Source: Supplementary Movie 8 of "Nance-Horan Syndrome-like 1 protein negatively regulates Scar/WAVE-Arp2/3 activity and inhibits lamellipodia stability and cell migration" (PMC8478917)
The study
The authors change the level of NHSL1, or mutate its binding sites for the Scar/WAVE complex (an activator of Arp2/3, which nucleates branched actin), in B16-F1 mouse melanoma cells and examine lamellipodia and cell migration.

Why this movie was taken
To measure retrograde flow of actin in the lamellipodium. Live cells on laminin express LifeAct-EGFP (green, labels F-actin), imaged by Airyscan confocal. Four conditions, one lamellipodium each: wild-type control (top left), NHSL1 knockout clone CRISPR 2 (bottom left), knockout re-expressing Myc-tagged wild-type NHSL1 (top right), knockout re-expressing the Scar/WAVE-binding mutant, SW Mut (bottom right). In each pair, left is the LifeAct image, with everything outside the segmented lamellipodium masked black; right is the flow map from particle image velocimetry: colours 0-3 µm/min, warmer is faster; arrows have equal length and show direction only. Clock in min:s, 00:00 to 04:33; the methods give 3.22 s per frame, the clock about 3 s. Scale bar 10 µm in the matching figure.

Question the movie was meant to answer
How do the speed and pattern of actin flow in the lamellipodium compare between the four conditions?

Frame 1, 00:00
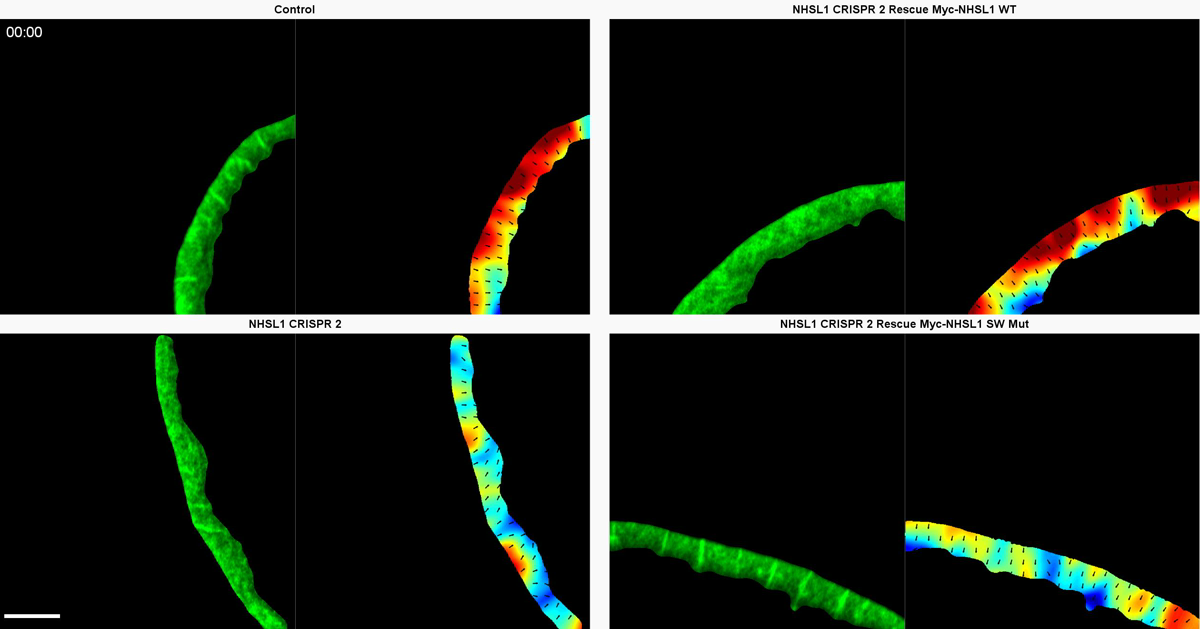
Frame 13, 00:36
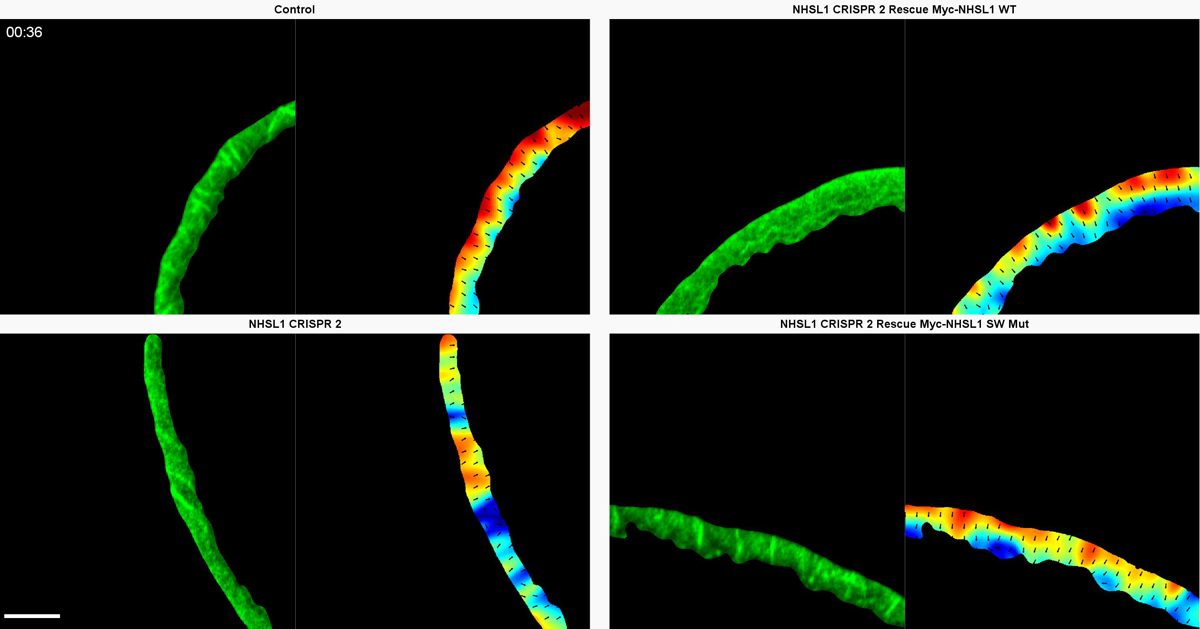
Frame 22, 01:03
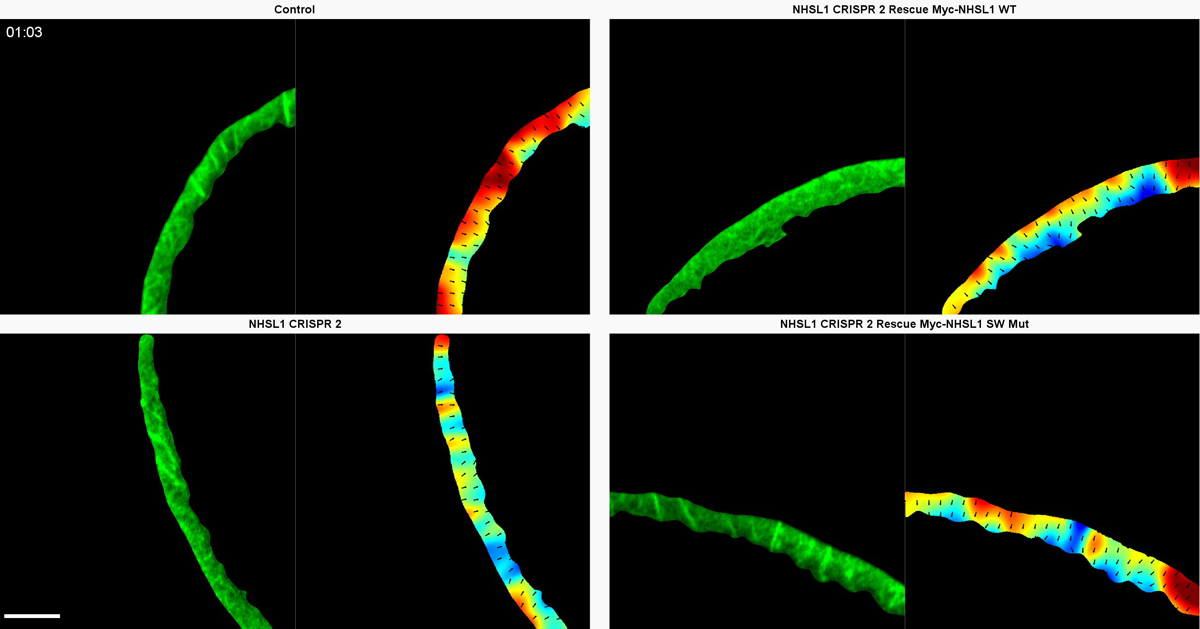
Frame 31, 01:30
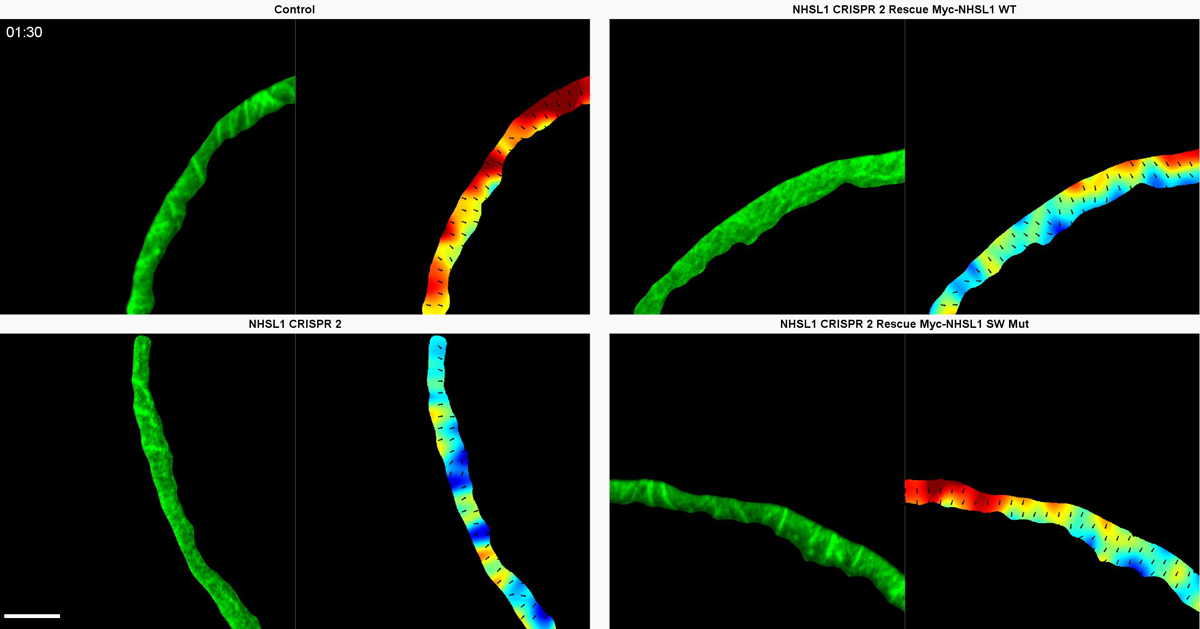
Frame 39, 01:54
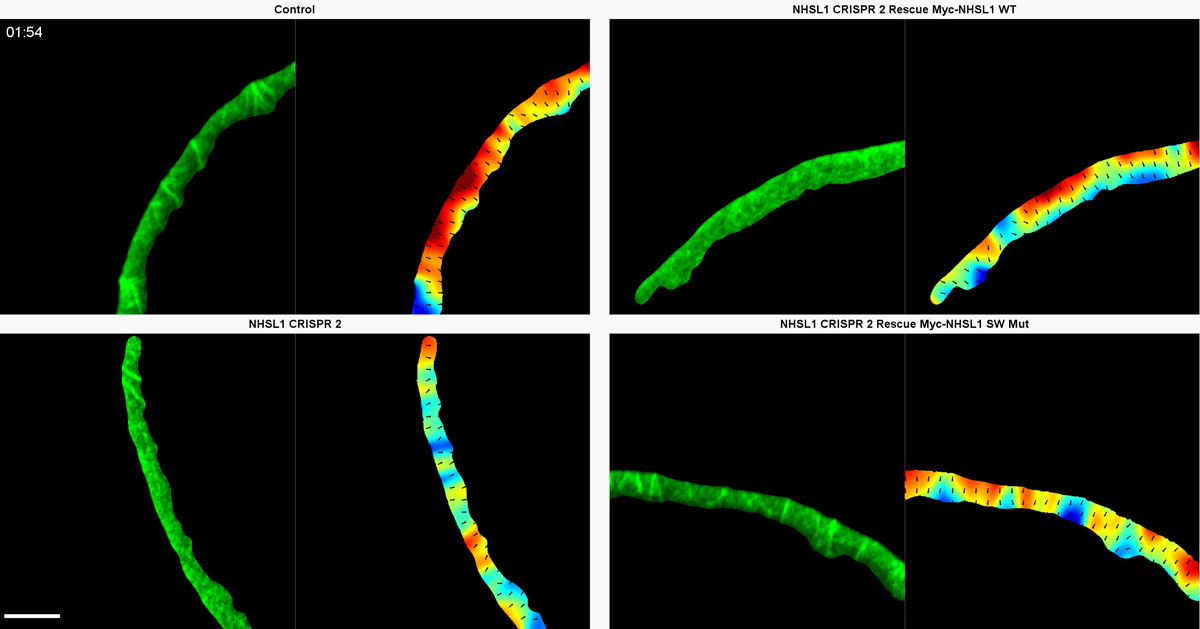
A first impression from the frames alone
Network extension (protrusion plus slip) is nearly the same in the control and both rescues, and only the knockout falls short. Seen: SW Mut starts with slow flow and the fastest edge, then swaps. From the notes, flow rises from about 1.5 to 2.3 µm/min while the edge slows from about 5.5 to 3.6 µm/min. The whole-movie sums are about 6.5 (control), 6.3 (wild-type rescue), 6.5 (SW Mut) and 4.6 µm/min (knockout). Established: network extension relative to the membrane is protrusion plus retrograde flow, and adhesion grip changes only how it is divided. Inference: NHSL1 loss lowers extension itself, and NHSL1 that cannot bind Scar/WAVE may restore it. Flow speed alone would then misrank the rescues, because their grip differs. This is one cell per condition, and the control flow is capped by the map scale.

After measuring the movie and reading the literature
Actin growth totals: already plotted, scale bar doubtful
In this movie the one cell lacking NHSL1 adds actin at its front more slowly than the other three cells shown, but the paper already plots this total for many cells and finds no significant rescue by either construct, and the first reader's totals mix two length scales because the movie's scale bar appears about twofold too short for its label or mislabelled.

What counts against the finding comes first. The claim needs many cells per condition with edge speed, uncapped flow and NHSL1 level; the movie has one cell each. The paper's own population plot of the same sum shows no significant rescue by either construct (Fig. 9c). The only other control and knockout pair examined (Movie 9) shows no knockout deficit, though the control signal is weak.

A lamellipodium grows by adding actin at its membrane. Growth appears partly as advance of the edge and partly as rearward slip, so the sum measures network extension. The reader's sums reproduce: on the scale bar I get 6.3 (control), 5.8 (wild-type rescue), 6.1 (SW Mut) and 4.4 µm/min (knockout), or 6.5, 6.3, 6.3 and 4.5 with flow taken beside the membrane. But these sums probably mix units. Arrows that the legend spaces 1 µm apart lie 2.15 µm apart by the bar, and a ×63 objective at 5× zoom should give a field near 27 µm, not 53 (field size is established optics). Corrected, the sums are 4.3, 3.7, 3.9 and 2.7, so the rescues reach 86-91% of control.

I also measured extension directly, as the speed at which LifeAct texture leaves the membrane. Synthetic movies recovered known speeds. The knockout is lowest at 4 of 4 time lags; at lag 2 it is 71% of control, SW Mut 91%, wild-type rescue 99%. The wild-type value drifts with lag, and the map and the direct method order the two rescues oppositely, so the rescues cannot be ranked.

In the SW Mut cell flow rises as the edge slows (r = -0.94; -0.53 detrended; corrected slope about -0.85) while extension stays nearly flat. This is clear in 1 of 4 cells; in the wild-type rescue both rise together. Adhesion was not imaged, so grip is untested.

The paper plots about 5.0 for control, 4.04 for knockout and 4.30 for both rescues; the knockout deficit is thus published. That the displayed rescues look nearly full is most simply cell-to-cell variation (inference). Nor does flow alone misrank the rescues: by flow and by sum both sit just above knockout. The authors cite uncontrolled re-expression and explain the deficit by filament density and membrane tension. Zebrafish Nhsl1b knockdown raises assembly, so the sign depends on the system.

Verdict: the knockout cell is lowest in this movie, the absolute sums are inflated by a doubtful scale bar, the knockout effect is already published, and the rescue claim is not supported by the population data. The bar in Fig. 9a and Movie 8 should be checked against raw metadata.

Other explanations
1) Near-equality of 6.3-6.5 is partly a unit artefact: bar-scaled edge speeds added to true-unit map flows. For: arrow spacing, optics, Fig. 10e speeds, direct flow close to map flow. Against: in the direct measurement scale cancels, and wild-type rescue is still 99%, SW Mut 91% and knockout 71% of control at lag 2. About 85% that the bar is wrong; this changes values and how equal the cells look, not that the knockout is lowest.
2) The bar is right and the PIV under-reads about twofold (cap of 3, 0.5 µm search box). For: 20% of control pixels saturate. Against: it needs the arrow spacing and expected field to be wrong too. About 15%.
3) NHSL1 restores extension without Scar/WAVE binding. For: 1 of 1 SW Mut cell here; SW Mut also rescued whole-cell Arp2/3 activity. Against: Fig. 9c, not significant. About 7%.
4) Clutch exchange at constant extension. For: 1 of 4 cells (SW Mut). Against: absent in the wild-type rescue and knockout, and in control after detrending; adhesion not imaged. About 50% as the cause in that cell; not attributable to genotype.

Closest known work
Nearest: PMC8478917 (source, opened): same quantity, same four conditions, many cells; same knockout deficit; rescues not significant. Left as new: only the exchange over time in one SW Mut cell.
PMC11871229 (opened, passages): zebrafish Nhsl1b knockdown leaves protrusion speed unchanged but INCREASES flow and assembly rate; same kind of sum, opposite sign.
PMC5364437 (opened): B16 FMNL2/3 loss lowers protrusion while network assembly (flow plus protrusion) is unchanged; the sum and the split are separable, different gene.
PMC10272187 (opened, passages): NHSL1 in a WAVE Shell Complex; no flow measurement in the passages read.
PMC2535565 (abstract opening only): nascent adhesions trigger the switch from fast to slow flow, a clutch precedent.
Dolati et al. 2018: known only through the source paper, not opened.

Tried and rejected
Lab-frame texture correlation: usable in control and wild-type rescue, but knockout and some SW Mut peaks jumped to front-locked structure; replaced by the membrane-frame method with front-locked signal removed. Bar-scaled flow (4-6 µm/min) first suggested the map under-reads twofold; the arrow spacing and optics made the bar the likelier error. Local sector exchange: SW Mut r -0.57, control -0.36, knockout +0.09, wild-type rescue +0.08. Consecutive frames of the control LifeAct panel never repeat. Suppl. page 38 could not be shown.

